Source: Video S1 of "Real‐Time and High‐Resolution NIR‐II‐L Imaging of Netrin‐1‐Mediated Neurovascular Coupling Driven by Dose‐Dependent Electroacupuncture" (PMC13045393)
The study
The authors image blood vessels of the ovary in living, anaesthetised mice using near-infrared fluorescence (NIR-II-L, 1500–1900 nm), and test how electroacupuncture affects them, in control (sham) mice and in a DHT-induced mouse model of polycystic ovary syndrome.

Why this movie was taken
It compares the ovary before and after one immediate electroacupuncture session (iEA); labels in the frames read "Before iEA" and "Post iEA". Lanthanide nanocrystals injected into a vein circulate in the blood and emit at about 1532 nm under 980 nm excitation, so brightness reports labelled blood. Three panels: left, grey fluorescence; middle, vessel surfaces reconstructed by software; right, overlay. Cyan to magenta probably encodes relative volume of circulating nanocrystals, as in the matching figure. In the main experiment iEA was given on both sides at points SP 6 and ST 29 (2 Hz, 3 mA), with images from -10 to -1 s and 0 to 9 s around stimulation onset. The movie has no detailed caption: whether the mouse is sham or PCOS, the stimulation setting, the timing and the scale are unconfirmed.

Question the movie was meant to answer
Does the signal in the ovarian vessels, or their apparent width, differ before and after iEA, and if so where?

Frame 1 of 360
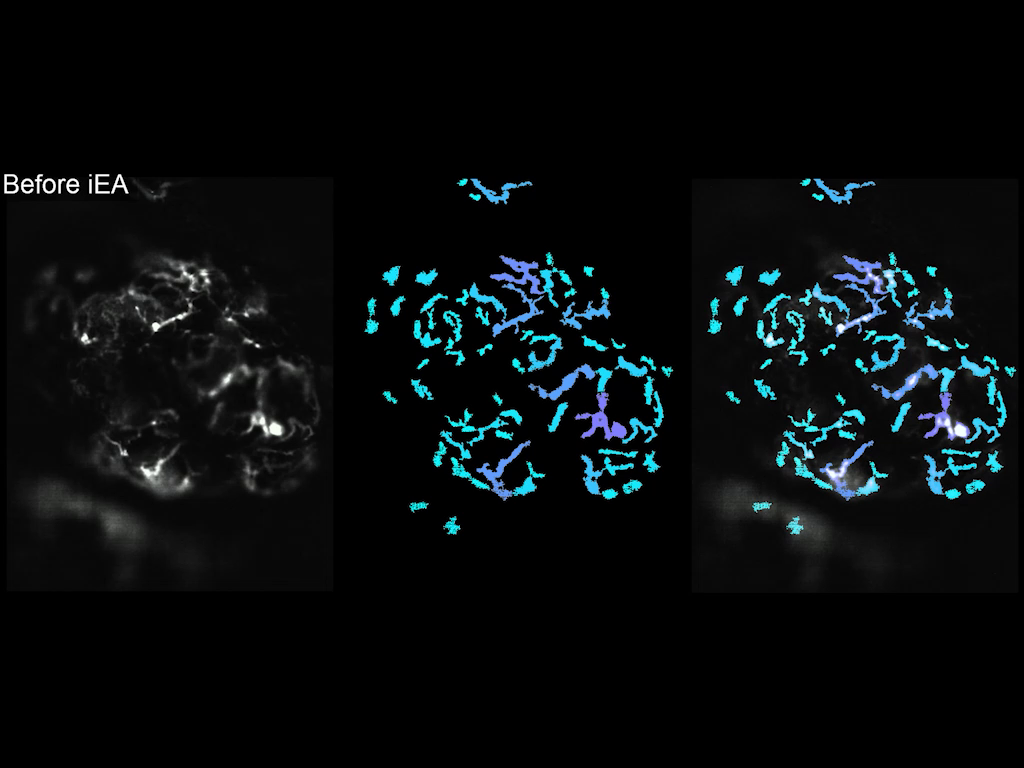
The ovary's blood supply is at its pre-stimulation baseline, with labelled blood already filling a branching network. In the mammalian ovary generally, coiled arteries enter at the hilum and branch through the medulla into the cortex, where capillary wreaths in the theca surround each follicle. The granulosa layer inside has no vessels, so oxygen, gonadotropins and steroid precursors must cross from that wreath. Several curved vessels here enclose dark, rounded areas, probably follicles, although corpora lutea or unlabelled stroma cannot be excluded.

Smooth muscle in the arterial walls sets the inflow, partly under sympathetic control. In rats, low-frequency electroacupuncture can change ovarian blood flow through the ovarian sympathetic nerves; the experiment asks whether one session shifts vascular filling or calibre here.

At baseline, filling is uneven. A few branching trunks and one intense focus carry the strongest nanocrystal signal and, if the map encodes volume as presumed, the higher values, while most thin segments sit at the low end. The bright foci may be wide vessels, or coiled ones stacked in depth. The gaps between mapped segments probably reflect vessels too dim or deep to be traced, not interrupted flow. A single frame shows blood content, not its speed or direction.

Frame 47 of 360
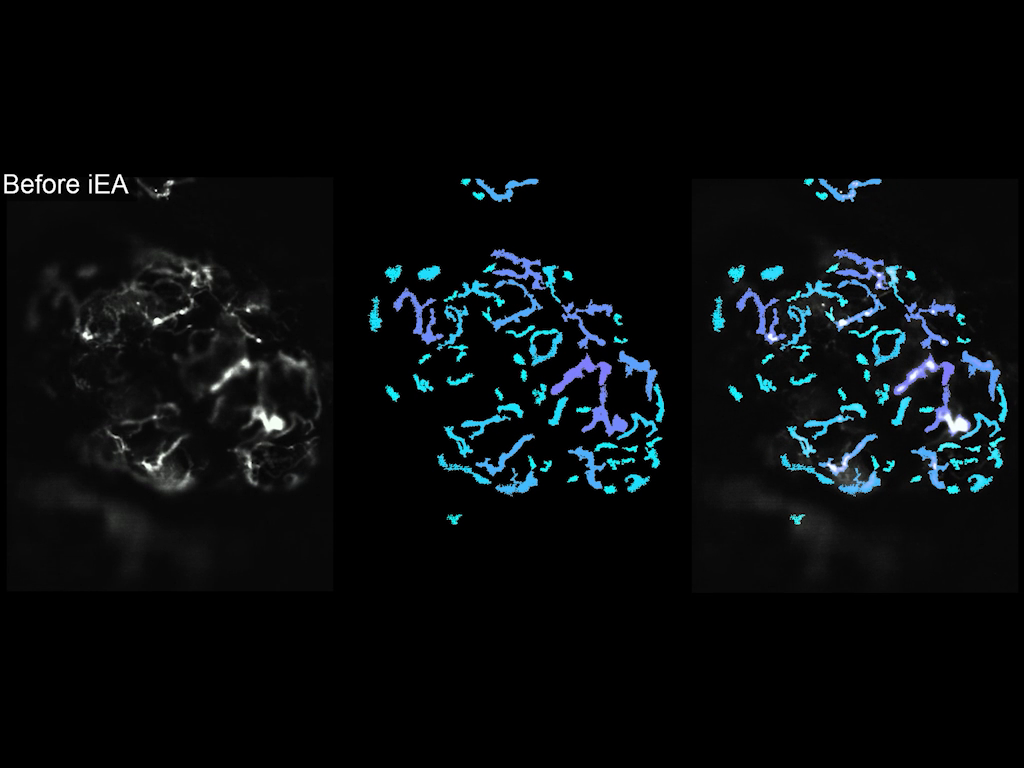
The ovary is still unstimulated, and its vascular tree keeps the same layout: the same trunks, follicle-sized loops and intense focus stay filled, with no branch clearly widening or closing. Blood content looks steady, because the nanocrystal signal summed over the ovary hardly varies. By the end, the central trunk and the vessel fragment beyond the ovary's upper edge shine more strongly, while the diffuse signal from tissue outside the ovary falls by about two fifths. These shifts build up gradually and do not swing back, while the ovary itself creeps slightly, so slow settling of the tissue through focus fits better than breathing or a general rise in inflow. Local vasomotion, the spontaneous rhythmic tone of arteriolar muscle, could contribute.

The mapped values need more caution than I gave them at first. The branch leading to the intense focus jumps between low and high values, apparently as the software joins it to that focus or separates it, so a value seems to describe a whole connected piece rather than local filling. An effect of iEA would have to exceed this baseline flicker and also appear in the raw nanocrystal signal.

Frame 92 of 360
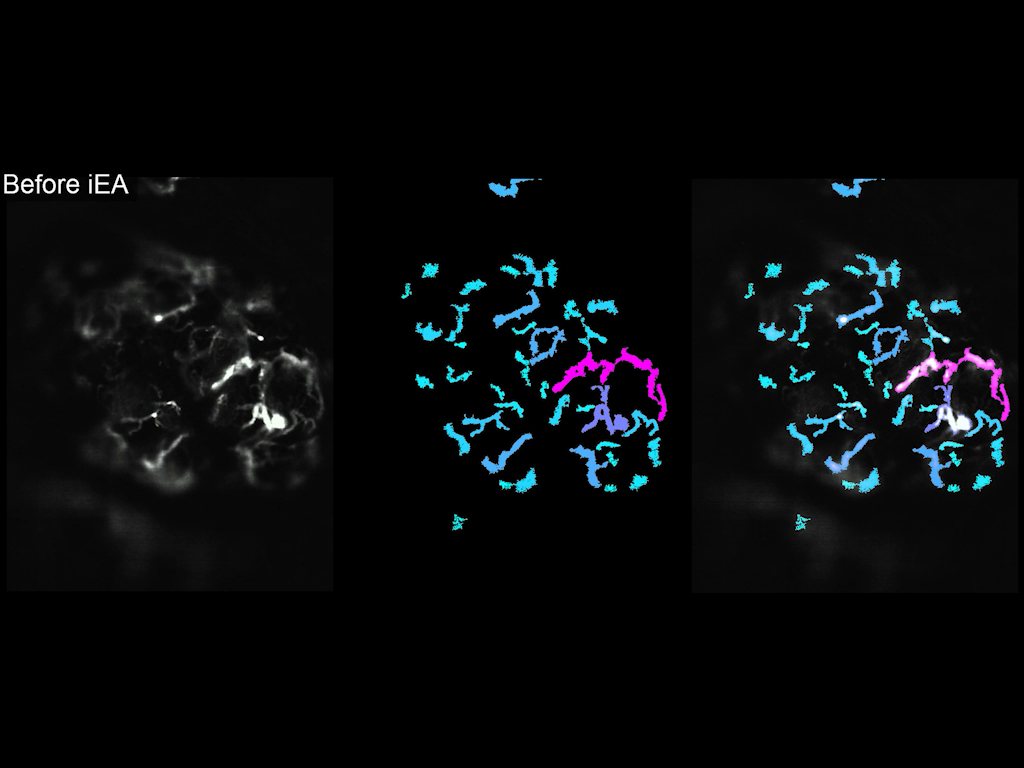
The ovary is still at baseline, and the blood supply itself probably changes little; what changes is which depth of it is seen. Vessels in the outer region near the top lose their fine detail, while fine vessels in the centre, including a small closed loop, and an arch around a large dark, rounded area become sharper. Most of this happens early, is not reversed and is opposite in neighbouring regions, so a slow focus shift or displacement of the ovary fits well. The trunk becomes brighter yet no wider, as sharper focus on the same blood would make it. Constriction above with filling below cannot be excluded, but the lost branches blur rather than narrow.

The intense focus now shows a small loop beside it, supporting a coiled or folded vessel, as is typical of ovarian arteries. The arch probably supplies the wall of a follicle or corpus luteum.

The arch's final jump to the top mapped value comes as the software joins it to the central trunk, without a matching surge in nanocrystal signal, so it is not evidence of dilation.

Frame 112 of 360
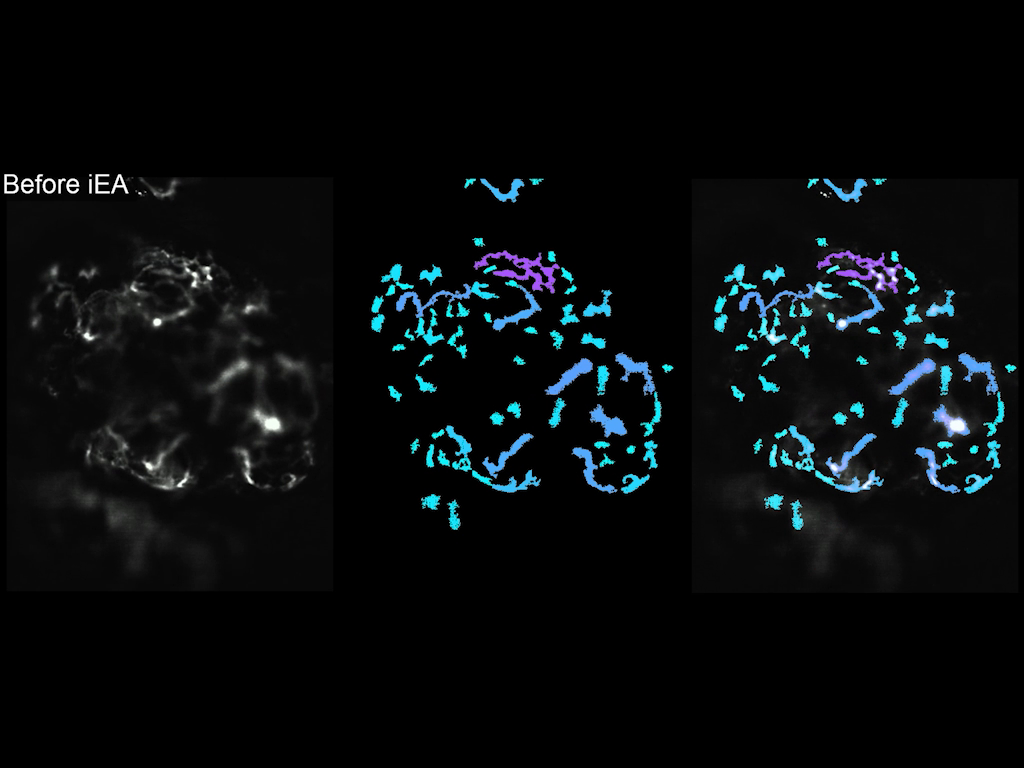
The ovary, still before stimulation, probably keeps the same blood supply while a different depth of its cortex comes into view. Over two successive images, then holding steady, fine branching vessels sharpen around the upper and lower margins, as does the vessel fragment beyond the upper edge, while the central branches and the loop beside the intense focus blur. Midway both sets are visible together, and nanocrystal signal summed over the ovary stays nearly constant, so this does not look like blood leaving one and filling the other. A rounded ovary shifting toward or away from the lens would give this centre-to-rim pattern. The new view holds instead of cycling, so slow tissue displacement or refocusing fits better than breathing.

Detail near the top, lost in the last interval, has returned, so the displacement is reversible and not a one-way scan.

The regained rim network is dense and curved, consistent with capillaries around follicles. The blurred central trunk looks broader but its peak signal halves, as defocus would do without dilation, and the arch's mapped value drops as the software splits it. Any iEA comparison needs matched depth.

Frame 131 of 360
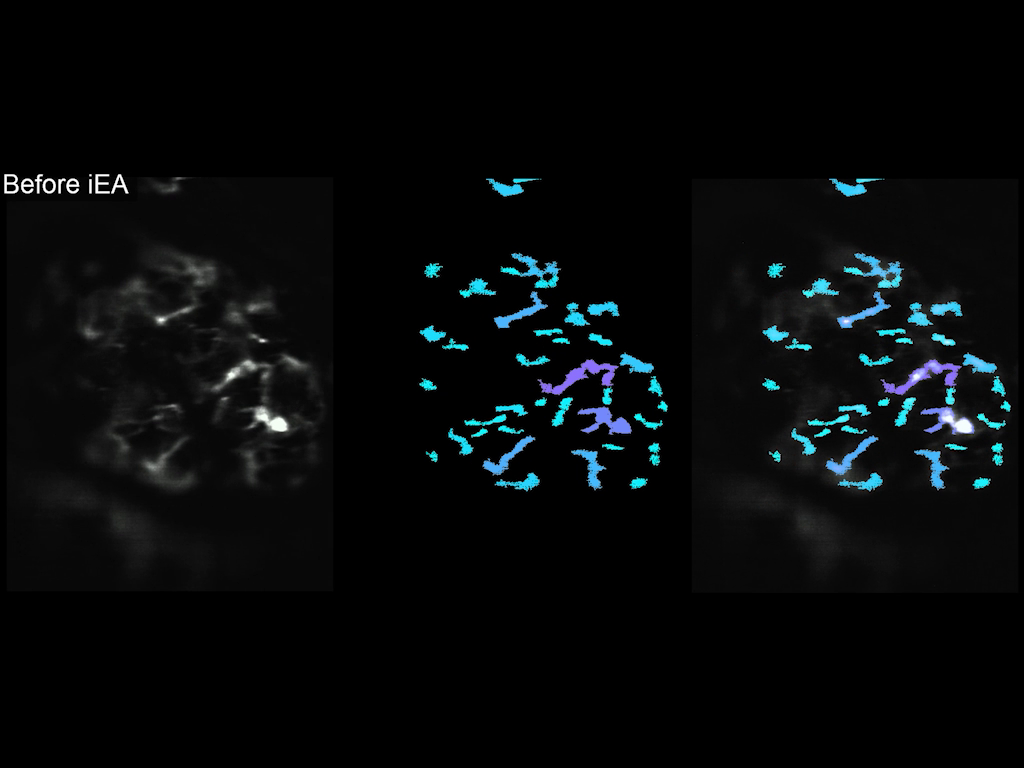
The ovary is still unstimulated, and its blood supply probably stays much the same while the tissue moves back to an earlier depth. The fine capillaries at the rim blur as the central trunk, its branches and the forked vessel at the intense focus sharpen, with both sets visible together in passing. This restores roughly the earlier centre-sharp view, so reversible displacement or refocusing fits better than a one-way scan. The trunk looks narrower and more irregular once sharp, supporting defocus as the cause of its earlier breadth.

The small closed vascular loop near the centre, possibly the capillary wreath of a small follicle, reappears with this depth. In the last image before stimulation, it and other fine vessels smear sideways as the ovary slides during the exposure; capillaries have not closed. Signal across the ovary dips by about a sixth in that single image.

The trunk briefly reaches the top mapped value when joined to the focus, then drops when separated while nanocrystal signal barely changes, so neither jump shows vasodilation or constriction.

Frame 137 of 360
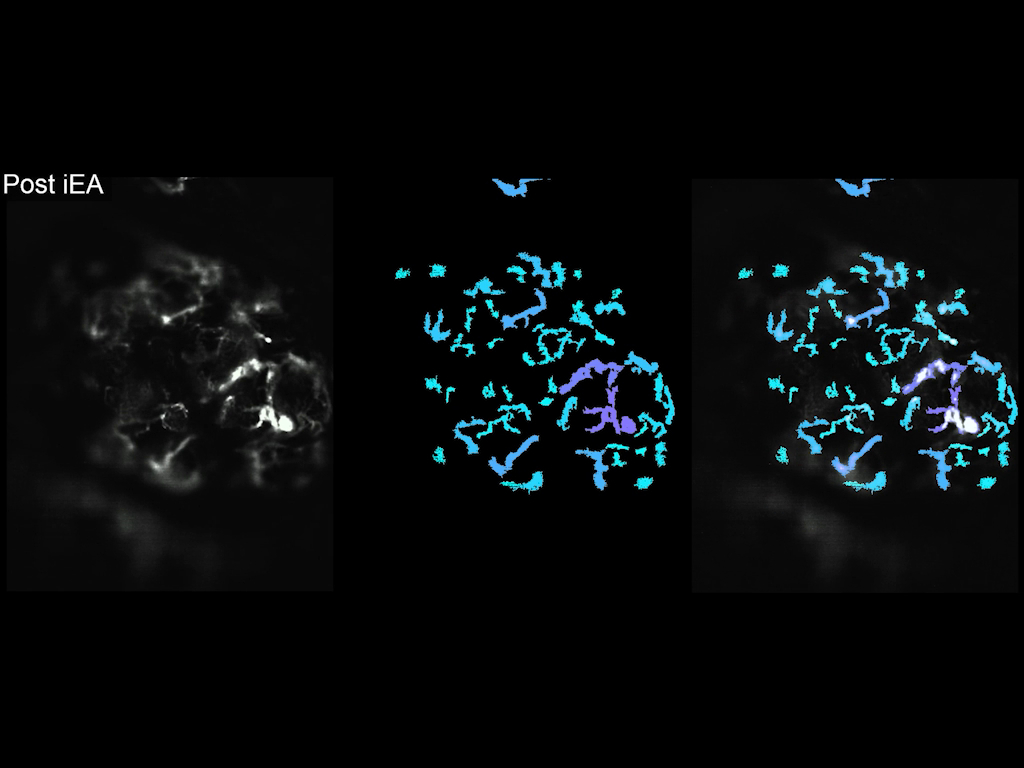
The ovary is now shown after iEA with the same vascular layout, and its blood content has not visibly changed. Fine vessels reappear in the centre, including the small closed loop that may be a follicle's capillary wreath, and a ring and side branches beside the forked vessel resolve. They had smeared in the last image before stimulation, so their return is a recovery from tissue motion and not capillary recruitment.

The trunk and fork look stronger than in that smeared image, but they match the last sharp baseline view: once the two views are aligned, nanocrystal signal in the trunk, the fork and the ovary as a whole agrees within a few per cent, and no vessel is wider. The ovary has slid sideways by about 3% of its width across the change of label. A twitch of muscle or gut at the start of stimulation could do this, as could handling or a gap between recordings.

If iEA engages ovarian sympathetic nerves, arteriolar tone could change within seconds; this first view, at an unconfirmed delay, shows no effect on filling yet.

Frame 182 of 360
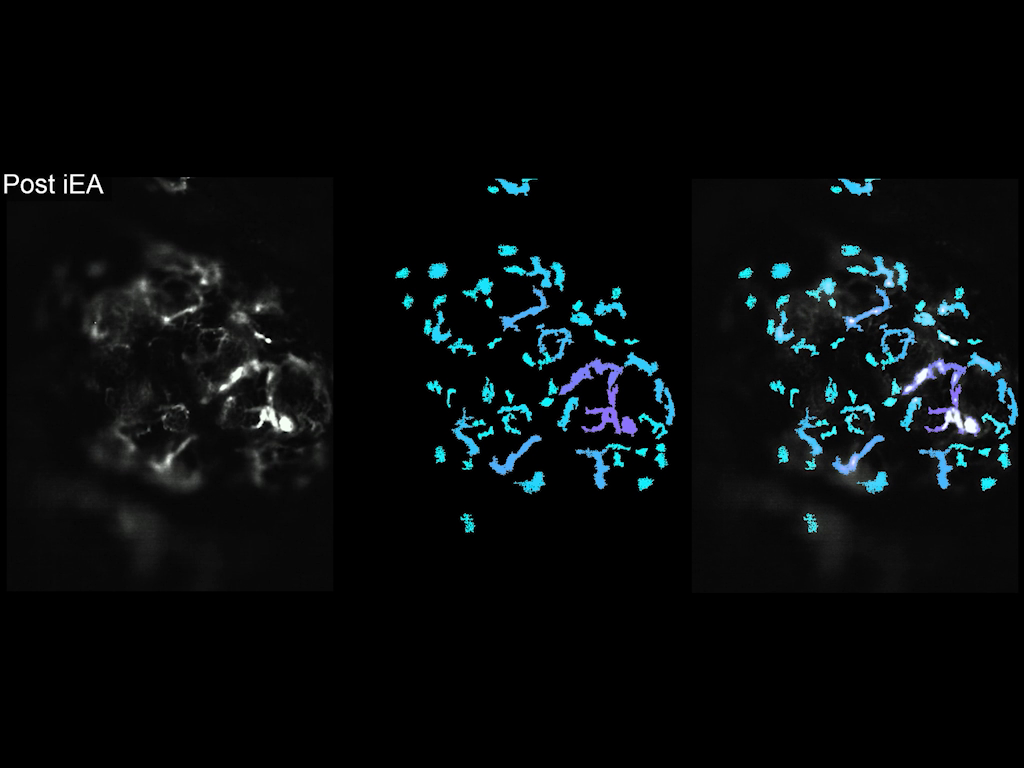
The ovary's blood supply first holds steady after iEA, then the central trunk begins to fill more strongly. Until about frame 161, nanocrystal signal in the trunk, forked vessel and arch stays flat. By the end, signal summed across the trunk is about a sixth higher and the trunk looks slightly broader, while the branch to the fork keeps its signal and its thin, sharp profile and the arch dims a little. Defocus would broaden a vessel while dimming its centre, which is not what the trunk does, so a local rise in blood content, perhaps with slight dilation, is a fair possibility. The trunk shifting into better view is another, because its brightest parts are near saturation and hide detail.

Depth is steadier than before stimulation, and no new branch fills. Signal over the whole ovary rises by less than a tenth, still close to the baseline range. Vessels around the rounded areas near the top look crisper only at the end, probably from a small tissue shift.

The trunk and fork briefly reach the top mapped value when traced as one piece, then return without a matching signal surge.

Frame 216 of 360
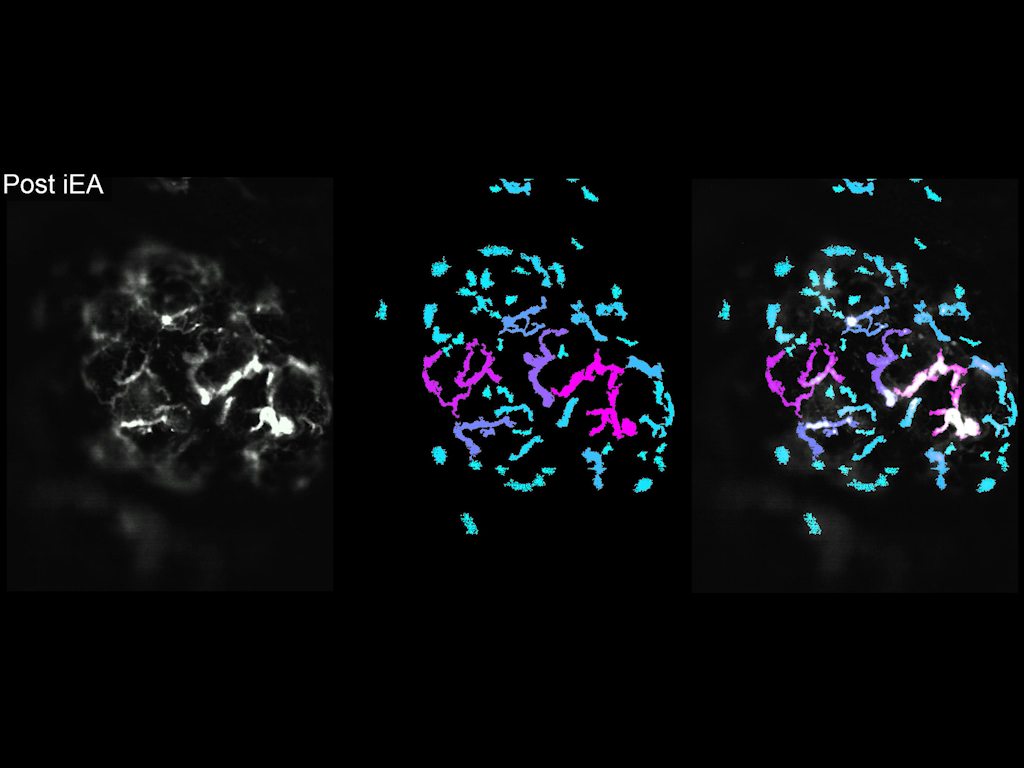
The ovary now returns more nanocrystal signal than at any time before stimulation, led by its central trunk and fork. Signal over the whole ovary climbs step by step by about a third, to beyond the whole baseline range, while tissue outside the ovary stays unchanged. The trunk broadens further, then partly narrows, and its summed signal exceeds its sharpest baseline views. The branch to the fork gains nearly half while staying thin and sharp. Added blood content in these vessels therefore becomes plausible, since focus alone changed the total little at baseline.

Depth or tilt changes too. A curved vessel sharpens at the trunk's end, running toward a ring around a small dark area, and fine branches resolve around two follicle-sized areas on the opposite side from the fork, a layout suited to a trunk supplying capillary wreaths. Meanwhile the lower rim and upper net lose about a quarter of their signal, and the oblique vessel below the central loop fades. Redistribution of blood could give such an exchange, but no filling front advances.

The faint new network gets a high mapped value once traced as one piece, again showing that connectivity drives the map.

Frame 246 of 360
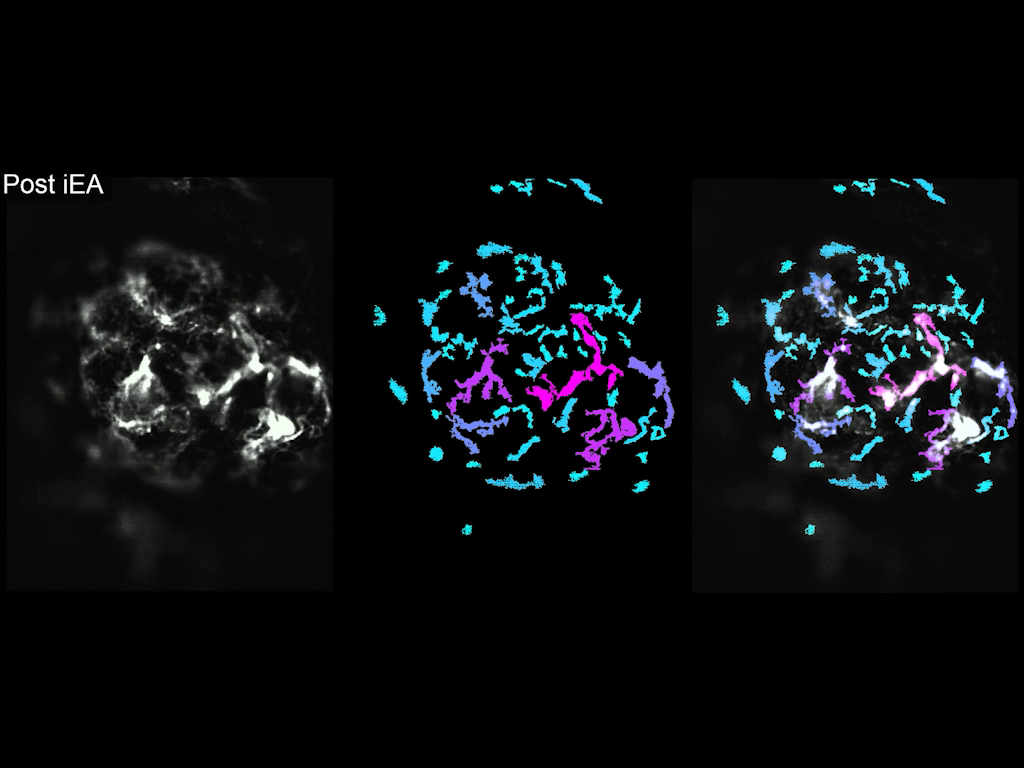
The ovary keeps gaining nanocrystal signal, now most strongly in larger vessels beside its follicle-sized areas. Over several successive images, faint branches opposite the fork give way to a strong vessel that fans out over the rounded area and then stays; signal there more than doubles. The arch's signal also roughly doubles and it looks wider, though its centre is clipped. The trunk's outward branch and a tangle beside the intense focus strengthen later. Signal over the whole ovary rises by another third, with tissue outside still unchanged.

These gains far outweigh the losses, in the curved vessel toward the small ring and the link from trunk to fork, so an exchange of depth layers alone explains them poorly. More blood in the feeding branches, by arteriolar dilation or inflow, would fit. So would the ovary shifting toward the surface, with less light-absorbing tissue or fluid above it. The fan gains strength as well as detail, but a broader vessel coming into focus would look similar, and no filling front advances.

The fan's mapped value falls as its lower branch splits off, although its raw signal stays strong. The trunk reaches the top value after gaining its outward branch, even without the fork, so joining the focus is not required.

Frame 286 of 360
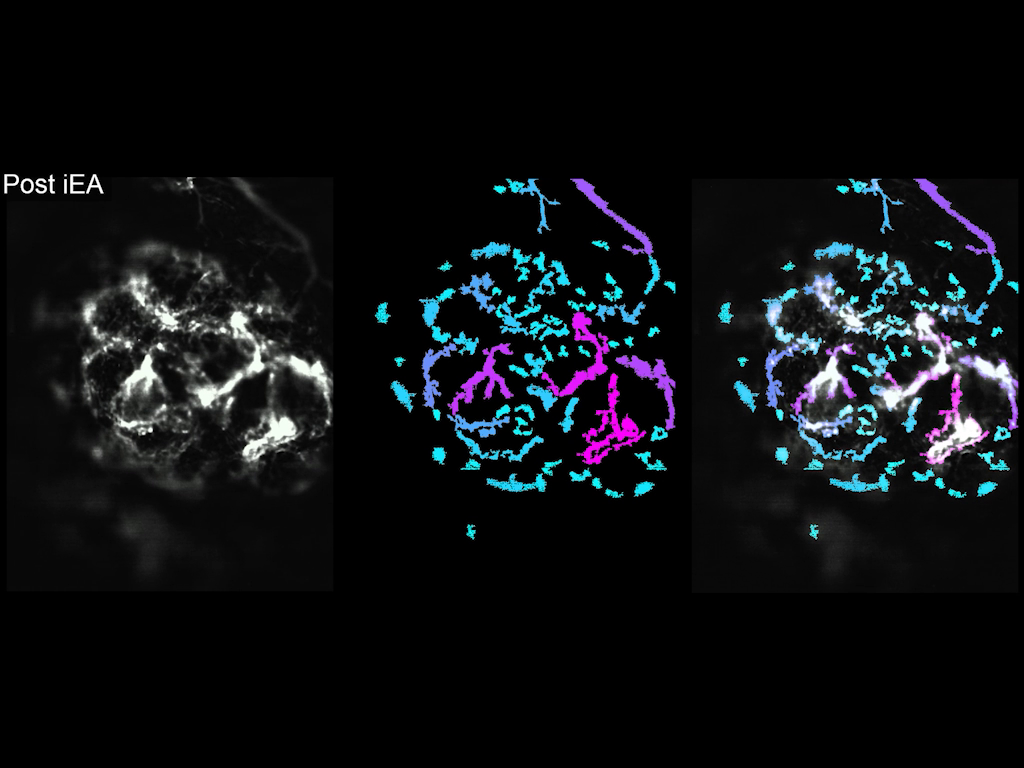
The ovary continues to brighten, its outer capillary bed becomes more visible and its main vessels stay full. Nanocrystal signal over the whole organ rises by about another third in small, regular steps. Fine, net-like vessels sharpen around the rounded areas along the upper and outer margins, consistent with follicular capillary wreaths, and the upper rings gain about two fifths.

A long vessel beyond the ovary emerges gradually into a continuous curved course on the trunk's side. It showed nothing at baseline, even when the rim was sharp, and is separate from the fragment seen at the upper edge then. A second, shorter vessel appears between them. Both lie outside the follicle-bearing tissue and gain sharpness with signal, so they may be coming into view by displacement or tilt instead of opening.

The trunk, fan and arch do not blur as they brighten, so greater blood content remains a serious possibility alongside a shift toward the surface. The fan gains only slightly; the arch looks wider, but its saturated centre makes the width unreliable.

The trunk's and fan's mapped values repeatedly fall when their pieces split and return to the top when they rejoin, without comparable swings in nanocrystal signal.

